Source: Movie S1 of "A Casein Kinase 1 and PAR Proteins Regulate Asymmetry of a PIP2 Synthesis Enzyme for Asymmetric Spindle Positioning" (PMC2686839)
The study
The authors ask how cell polarity, set by the PAR proteins, is linked to the position of the mitotic spindle in the asymmetric first division of the C. elegans embryo. One candidate, from an earlier RNAi filming screen, is CSNK-1, a gamma isoform of casein kinase 1.

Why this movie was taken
To follow the CSNK-1 protein in a living embryo, alongside antibody staining of fixed ones. The embryo carries a GFP::CSNK-1 transgene (strain JA1354, pie-1 promoter), with no RNAi treatment mentioned. The single grey channel is GFP fluorescence, so brighter means more GFP::CSNK-1; there is no separate marker for membrane, DNA or microtubules. One panel, spinning disk confocal. The methods say GFP movies were taken every second in a single focal plane; the file has 350 frames, with no printed clock or scale bar. The paper's figures place anterior to the left; this is not stated for the movie.

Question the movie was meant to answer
Where is GFP::CSNK-1 in the early embryo, and does its distribution change over time?

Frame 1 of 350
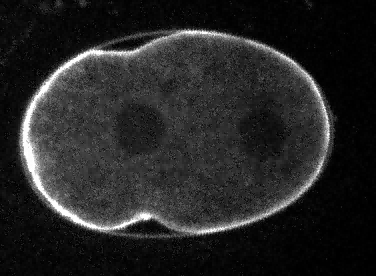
This is a one-cell *C. elegans* embryo establishing its anterior–posterior axis before its asymmetric first division. In other work, a cue from the sperm centrosomes drives actomyosin flow toward the anterior, segregating PAR-3/PAR-6/PKC-3 there while PAR-1 and PAR-2 take the posterior cortex. Cortical GPR-1/2, LIN-5 and dynein later pull the spindle toward the posterior. CSNK-1 is a candidate link between these two systems. Gamma-type casein kinases are generally membrane-anchored through lipid modification, so the question is whether the kinase follows the polarity axis as the cell cycle proceeds.

The embryo is now in pseudocleavage, a transient contraction of its cortex: two opposite indentations pull away from the surrounding envelope. The two dark discs are the pronuclei, which exclude GFP::CSNK-1. One lies in the plane of the furrow, which argues against true cytokinesis. The furrow position and pronuclear arrangement suggest anterior is left, with the oocyte pronucleus probably migrating toward the sperm pronucleus at right.

GFP::CSNK-1 lines the whole cell surface over a weaker cytoplasmic pool, and is already stronger along the presumed anterior cortex, though clearly present at the posterior. Flow could have carried it there, but one frame cannot show this; membrane folding may also brighten the furrow locally.

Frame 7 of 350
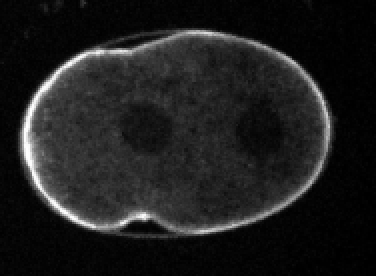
The two pronuclei are now closing on each other, which supports the earlier guess that this is pronuclear migration. The presumed oocyte pronucleus shifts steadily toward the posterior while its sperm-side partner moves slightly anteriorly, so the gap between them narrows. In other work, dynein on the oocyte pronuclear envelope walks toward the minus ends of microtubules from the sperm asters, while the sperm pronucleus and its centrosomes begin to centre. That is probably what drives this approach, though microtubules are not labelled here.

The pseudocleavage furrow is still present, but its shallower side has already begun to relax, losing about a fifth of its depth, while the deeper side is only slightly blunter. GFP::CSNK-1 keeps its anterior bias at the cortex, and the abrupt edge of the bright region beside the deeper notch shifts very slightly anteriorly, so the asymmetry persists while the pronuclei move. The slight dimming affects the posterior cortex and cytoplasm alike, suggesting bleaching or display differences rather than loss of the kinase from the membrane.

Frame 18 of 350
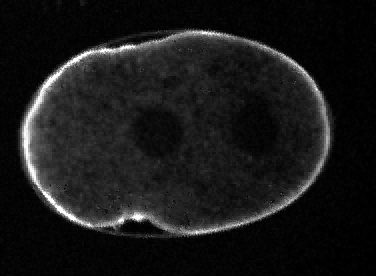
The pronuclei keep converging, and pseudocleavage keeps relaxing on its shallower side. The presumed oocyte pronucleus does most of the travelling, more than twice the shift of its partner, as expected if dynein is pulling it along sperm-aster microtubules while the sperm pronucleus centres more slowly. They are still well apart. The sperm pronucleus stands out less, mainly because the posterior cytoplasm around it has become dimmer.

The shallower furrow loses nearly half of its remaining depth, its sharp notch smoothing as the cell surface moves back toward the envelope. The deeper side keeps its depth, and its tip shifts anteriorly. In other work, pseudocleavage regresses as actomyosin contractility falls around pronuclear meeting, so this probably belongs to that decline.

GFP::CSNK-1 remains anteriorly enriched while the furrow relaxes. The abrupt edge of its bright region moves anteriorly together with the deeper notch, by about 2% of the embryo's length. Residual anterior cortical flow could carry both, although a travelling fold would look similar. The bright furrow tip itself could be folded membrane rather than local recruitment.

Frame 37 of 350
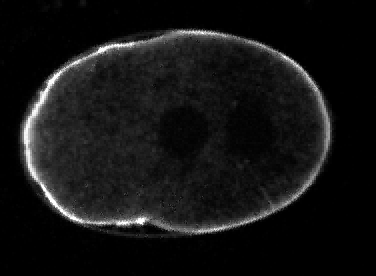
Pseudocleavage is now relaxing on its deeper side too, while the oocyte pronucleus speeds up toward its partner. It travels about twice as far in the second half of the interval as in the first, whereas the sperm pronucleus barely moves. That probably reflects stronger dynein engagement as the oocyte pronucleus gets deeper into the sperm asters; the two have still not met.

The remaining notch loses over a third of its depth and its centre drifts slightly posteriorly. Falling contractility probably lets the cortex spring back.

GFP::CSNK-1 stays enriched anteriorly. A bright stretch remains beside the flattening notch, then falls off abruptly posterior to it. This edge, which had been moving anteriorly with the notch, now holds its place while the notch drifts the other way. The two can therefore separate, so folding alone may not explain the edge, and any anterior flow that carried it has probably slowed. Late on, a faint thread extends inward from the posterior flank, with puncta roughly in line between it and the sperm pronucleus. It may be a membrane tubule pulled by dynein, as reported in other work, though this is tentative.

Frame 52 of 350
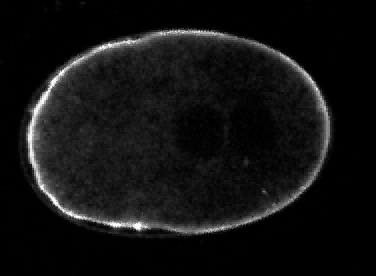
The pronuclei are meeting in the posterior half of the embryo, with only a thin seam of GFP::CSNK-1-containing material left between them. The oocyte pronucleus does the travelling, its advance slowing in the later frames, while its partner stays nearly in place. This fits dynein drawing it to the sperm asters until the two nuclei abut; the pair would next be expected to centre and rotate.

Pseudocleavage has almost gone: the deeper notch loses more than half of its remaining depth and its flank moves back against the envelope. At the same time the anterior pole starts to pull away from the envelope, by about 1% of the embryo's length, so the cell surface is tightening at the pole while the furrow lets go. A bright GFP::CSNK-1 focus remains where the notch was, so an open furrow is not needed to explain it, though a residual membrane fold still could. The kinase remains anteriorly enriched, showing that its asymmetry outlasts the furrow.

The thread at the posterior flank recurs, and puncta appear between it and the pronuclei. This strengthens the tubule reading; inward-moving vesicles are possible, but I cannot track individual puncta.

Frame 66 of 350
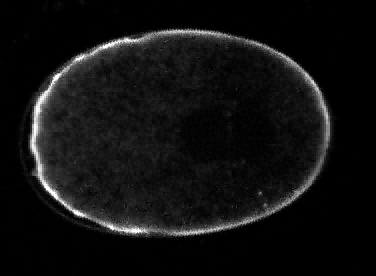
The pronuclei have met and now lie pressed together, their dark areas merging as the seam of GFP::CSNK-1 between them thins into faint dots. The pair stays in the posterior half, with no clear centration or rotation yet. Faint puncta near both ends of the seam may be membranes gathered around the centrosomes, which at this stage usually sit between the joined pronuclei, but centrosomes are unlabelled here.

Pseudocleavage is essentially over, yet the anterior cortex is still active: it ruffles into shallow dents and keeps drawing away from the envelope, so anterior actomyosin is probably still contracting. The notch focus spreads into a smooth bright stretch that still drops sharply posteriorly, favouring a real edge of CSNK-1 enrichment over folding alone.

The internal pool of GFP::CSNK-1 is graded too, weaker posteriorly. Haze from the bright anterior cortex adds to this, but the two adjacent pronuclei are almost equally dark, so haze is unlikely to explain it all. In other work, endoplasmic reticulum and early endosomes are also enriched anteriorly (PMC1876258). The posterior-flank puncta barely move, which argues against fast inward vesicle transport and leaves a tethered tubule possible.

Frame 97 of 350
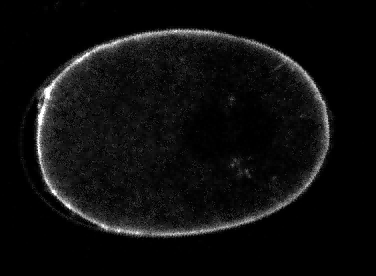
The joined pronuclei are probably preparing to centre and rotate, but have done neither: the pair stays in the posterior half with its seam still across the long axis. GFP::CSNK-1 puncta accumulate steadily at both ends of the seam, and the cluster on one side grows larger. This strengthens the idea that membranes, perhaps endosomes, are gathering around the two centrosomes, probably by dynein transport along astral microtubules. Direct recruitment of the kinase to centrosomes is less likely given the scattered, granular clusters.

The anterior cortex stops ruffling early in the interval and becomes smooth, while the pole flattens and draws slightly further from the envelope. Local contractions have therefore subsided, though some tension may remain. The late bright spot at the anterior shoulder may be a polar body contact or membrane fold.

GFP::CSNK-1 remains anteriorly enriched, but its formerly sharp boundaries now grade more gently into the posterior cortex. A fine thread also appears at the opposite posterior flank, so such possible tubules are not confined to one site.

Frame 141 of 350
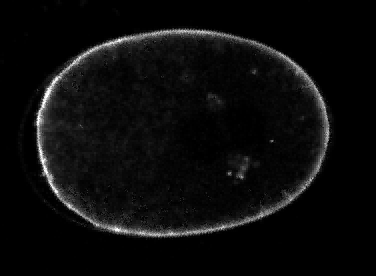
The pronuclear complex is probably starting to rotate. The GFP::CSNK-1 cluster at one end of the seam moves anteriorly, mostly in the first two-thirds of the interval, while the other barely moves, so the line between them tilts about 15° from transverse. If these clusters mark the centrosomes, the moving one would become the anterior spindle pole; unequal dynein-dependent pulling on astral microtubules probably drives the turn. Centration remains slight. The posterior cluster grows steadily, whereas the anterior one fades for some 15 frames before growing again, perhaps by slipping briefly out of focus.

Early on, many short threads project inward around the posterior cortex, on both flanks and at the pole. They soon give way to puncta just beneath the surface, few of which remain at the end. In embryos with a membrane marker, rare inward tubules are also mostly posterior and point to the centrosomes (PMC2924899), so pulling on the membrane is plausible here; endocytic carriers are the alternative.

The anterior surface does the opposite, sending short protrusions outward into the gap beneath the envelope, which mostly disappear as the pole rounds up. They resemble the filopodia that gather anteriorly in polarising zygotes and brighten any membrane protein there (PMC6679585). GFP::CSNK-1 stays anteriorly enriched.

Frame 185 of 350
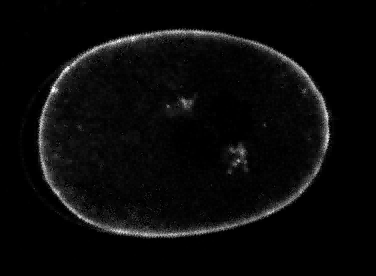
The pronuclear complex is now clearly rotating and has begun to centre, turning the future spindle axis toward the anterior–posterior axis. The anterior-going GFP::CSNK-1 cluster advances steadily, while its partner mainly shifts inward toward the long axis, so the line between them now lies roughly halfway between transverse and longitudinal. Their midpoint also moves anteriorly, though it is still posterior of centre. Dynein pulling on astral microtubules, from the cortex and probably from cytoplasmic organelles, would explain both motions.

The leading cluster brightens and spreads into uneven arms, one briefly extending back along the pronuclear edge. This fits membranes being arranged along microtubules or the nuclear envelope better than a compact centrosomal protein pool.

The cortical asymmetry of GFP::CSNK-1 falls sharply here, from about 1.4-fold to 1.1-fold, mostly within some 25 s as rotation gets going. The anterior cortex dims while the posterior cortex hardly changes, so uniform bleaching cannot be the cause. Most of the small bright foci along the anterior surface vanish over the same frames. Loss of folds or filopodia, which stack membrane in the light path, could therefore account for much of the drop; redistribution of the kinase is the alternative. One focus persists at the anterior shoulder.

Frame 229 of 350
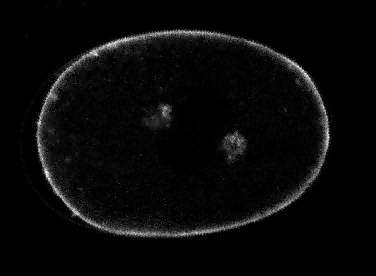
The pronuclear complex is completing most of its rotation and continues to centre, so the future spindle is coming close to the anterior–posterior axis. The line between the GFP::CSNK-1 clusters turns from about 45° to roughly 20–25° off that axis, mainly mid-interval, then slows. Their midpoint moves anteriorly but remains slightly posterior of centre. Their spacing hardly changes, so the complex turns as a unit, probably under dynein pulling, without spindle elongation. The paired nuclei still exclude GFP::CSNK-1 as a dark zone between the clusters, so their envelopes are still a barrier to the kinase.

The posterior cluster changes from scattered grains to a rounded rosette, while the anterior one keeps a bright spot beside a diffuse cloud. This fits endosome-like membranes packing around centrosomes, though neither is labelled.

A thread extends inward from the anterior flank for about 15 frames, pointing at the anterior cluster, then shortens to a cortical spot. That aim fits a membrane tubule drawn along an astral microtubule, as described with a membrane marker (PMC2924899), and shows that such threads are not exclusively posterior.

Cortical GFP::CSNK-1 retains only a weak anterior bias, while the anterior shoulder focus dims.

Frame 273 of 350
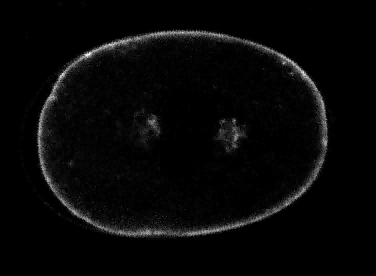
The nucleus-centrosome complex has almost finished rotating and centring, placing the future spindle nearly along the anterior-posterior axis. The line between the GFP::CSNK-1 clusters turns from just over 20° to under 10° off that axis, mostly early on. Their midpoint ends just posterior of centre. The clusters separate very little, so there is no sign of anaphase elongation. Astral microtubule pulling by dynein probably still drives the turn. The nuclear area between the clusters stays much darker than the cytoplasm beside it, so the envelopes are still keeping the kinase out.

Both clusters loosen into coarser puncta: the posterior one becomes star-like, and the anterior one forms an arc, brightest toward the nuclei, beside a dimmer area. Membranes crowding around a centrosome that excludes them would explain this, though a changing focal plane might too.

Puncta persist beneath one posterior flank, while the anterior shoulder regains a shallow dent with its dim focus inside. A brighter focus now sits further back on the same flank, where the inward thread shortened earlier, so membrane probably remains folded or tethered at the thread's base. Cortical GFP::CSNK-1 still has a weak anterior bias, so the kinase has not become uniform as the axis aligns.

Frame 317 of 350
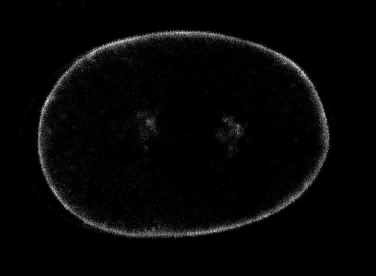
The nuclei begin to let GFP::CSNK-1 in, probably the start of nuclear envelope permeabilisation. The dark zone between the clusters becomes less distinct in roughly the last 20 frames: signal there rises slightly, first beside the anterior cluster, while the cytoplasm beside it does not brighten. In other work, pore disassembly starts near the centrosomes (PMC10355831), which fits this pattern, though the signal is very weak. If frames are one second apart, this begins about four minutes after pronuclear meeting.

The complex itself has settled close to the long axis and holds its place. The line between the clusters stays within several degrees of that axis, their midpoint remains just posterior of centre, and their spacing barely changes. Pulling forces on the two sides are therefore probably near balance, with no sign of anaphase.

Both clusters dim and loosen. The posterior one loses about half of its signal as the rosette opens into separate puncta, while the anterior arc fragments. The cortex fades less, so bleaching alone is unlikely; the membranes may be dispersing as microtubules reorganise, though focal drift could contribute.

The bright focus at the base of the former thread fades, and a small outward protrusion appears briefly on the opposite anterior flank. GFP::CSNK-1 still lines the whole cortex, but its anterior bias is now hard to discern.

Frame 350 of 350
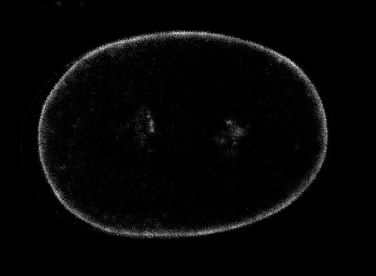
The nuclear barrier to GFP::CSNK-1 is lost as the movie ends, so the nuclear envelopes have probably become permeable before any visible anaphase. The area between the clusters keeps gaining faint signal, spreading from the anterior side toward the posterior, until it is at least as bright as the cytoplasm flanking it. Because the surroundings dim over the same frames, bleaching cannot produce this; membranes entering the spindle region could add to it.

The complex holds its aligned position. The clusters keep nearly the same spacing, within about 5° of the long axis with their midpoint just posterior of centre, so pulling forces probably remain near balance. The anterior cluster dims further, then in the last few frames brightens into a narrow transverse strip on its nuclear side, while the posterior one stays irregular but stops fading. The clusters are therefore not simply dispersing. The focus at the former thread base returns mid-interval and then fades, and faint puncta persist beneath the anterior cortex.

GFP::CSNK-1 still lines the whole cortex with little anterior bias. Across the movie, its anterior enrichment is strongest around pseudocleavage and pronuclear migration and falls most steeply as rotation gets going. Any early influence on pulling would probably have to outlast this asymmetry, but this movie cannot test that.

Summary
The one-cell embryo uses actomyosin to set up anterior–posterior polarity and, as known from other work, dynein pulling on microtubules to bring the pronuclei together and align the future spindle. Times assume one frame per second. At the start, GFP::CSNK-1 lines the whole cortex, strongest anteriorly, while pseudocleavage indents the cell. The oocyte pronucleus migrates posteriorly and meets its partner at about 50–65 s as the furrow relaxes. The anterior pole draws away from the envelope from about 40 to 100 s and ruffles until about 75 s. GFP::CSNK-1 puncta gather at both ends of the pronuclear seam, probably as membranes around the centrosomes. From about 100 to 270 s the complex rotates and centres, turning the line between the clusters from transverse to under 10° off the long axis. It then holds that position, just posterior of centre. From about 300 s GFP::CSNK-1 seeps into the nuclear area, and by about 335 s the dark zone is gone, probably reporting nuclear envelope permeabilisation. No anaphase or cytokinesis is seen, so the movie ends before the asymmetric division itself.

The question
The movie answers partly. GFP::CSNK-1 is mainly cortical, around the whole embryo, with a weaker cytoplasmic pool that is itself brighter anteriorly; the pronuclei exclude it until about 300 s. The anterior cortex is about 1.4 to 1.7 times brighter than the posterior in frames 1–76, about 1.5 times at frame 97 and 1.4 at frame 141. The ratio then drops to about 1.1 between frames 146 and 171 and is close to 1 by frame 317. The posterior cortex hardly dims during that drop, so uniform bleaching is not the cause. The early ratio is if anything underestimated, because the anterior cortex is near the top of the display range, but anterior folds and filopodia may inflate it. Internal puncta form two conspicuous clusters by frame 229, then weaken. How the bias arises, whether PAR proteins control it, and what happens in anaphase are not shown.

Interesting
1. GFP::CSNK-1 clusters at the presumed centrosomes. Early endosomes travel from cortex to centrosome and gather especially around the anterior aster (PMC1876258), and a membrane-lipid marker also accumulates at centrosomes (PMC2924899). Here the posterior cluster has the stronger signal for most of the movie. I am fairly confident of the position, less of the identity, and unsure the size difference is more than focus. Co-imaging with RAB-5, RAB-11 and tubulin, in z-stacks and after dynein depletion, would test this.

2. Threads extend inward from the cortex, with a burst around the posterior at frames 97–111 and one on the anterior flank at about frames 208–222 that points at the anterior cluster. They could be membrane tubules pulled by microtubules, as seen mostly in the posterior with a membrane marker (PMC2924899), here well before anaphase. I am moderately confident that they are real, tentative on cause. A PH-domain membrane marker with GPR-1/2 or dynein depletion would test this.

3. Anterior enrichment falls most steeply after ruffling and outward protrusions have largely ceased and as small anterior foci vanish (frames 146–171). In other work, anterior filopodia alone create apparent enrichment of membrane proteins (PMC6679585), so part of the early bias may be extra membrane. I am confident of the order, not of cause. The ratio of GFP::CSNK-1 to a membrane marker, with and without myosin inhibition, would separate these.

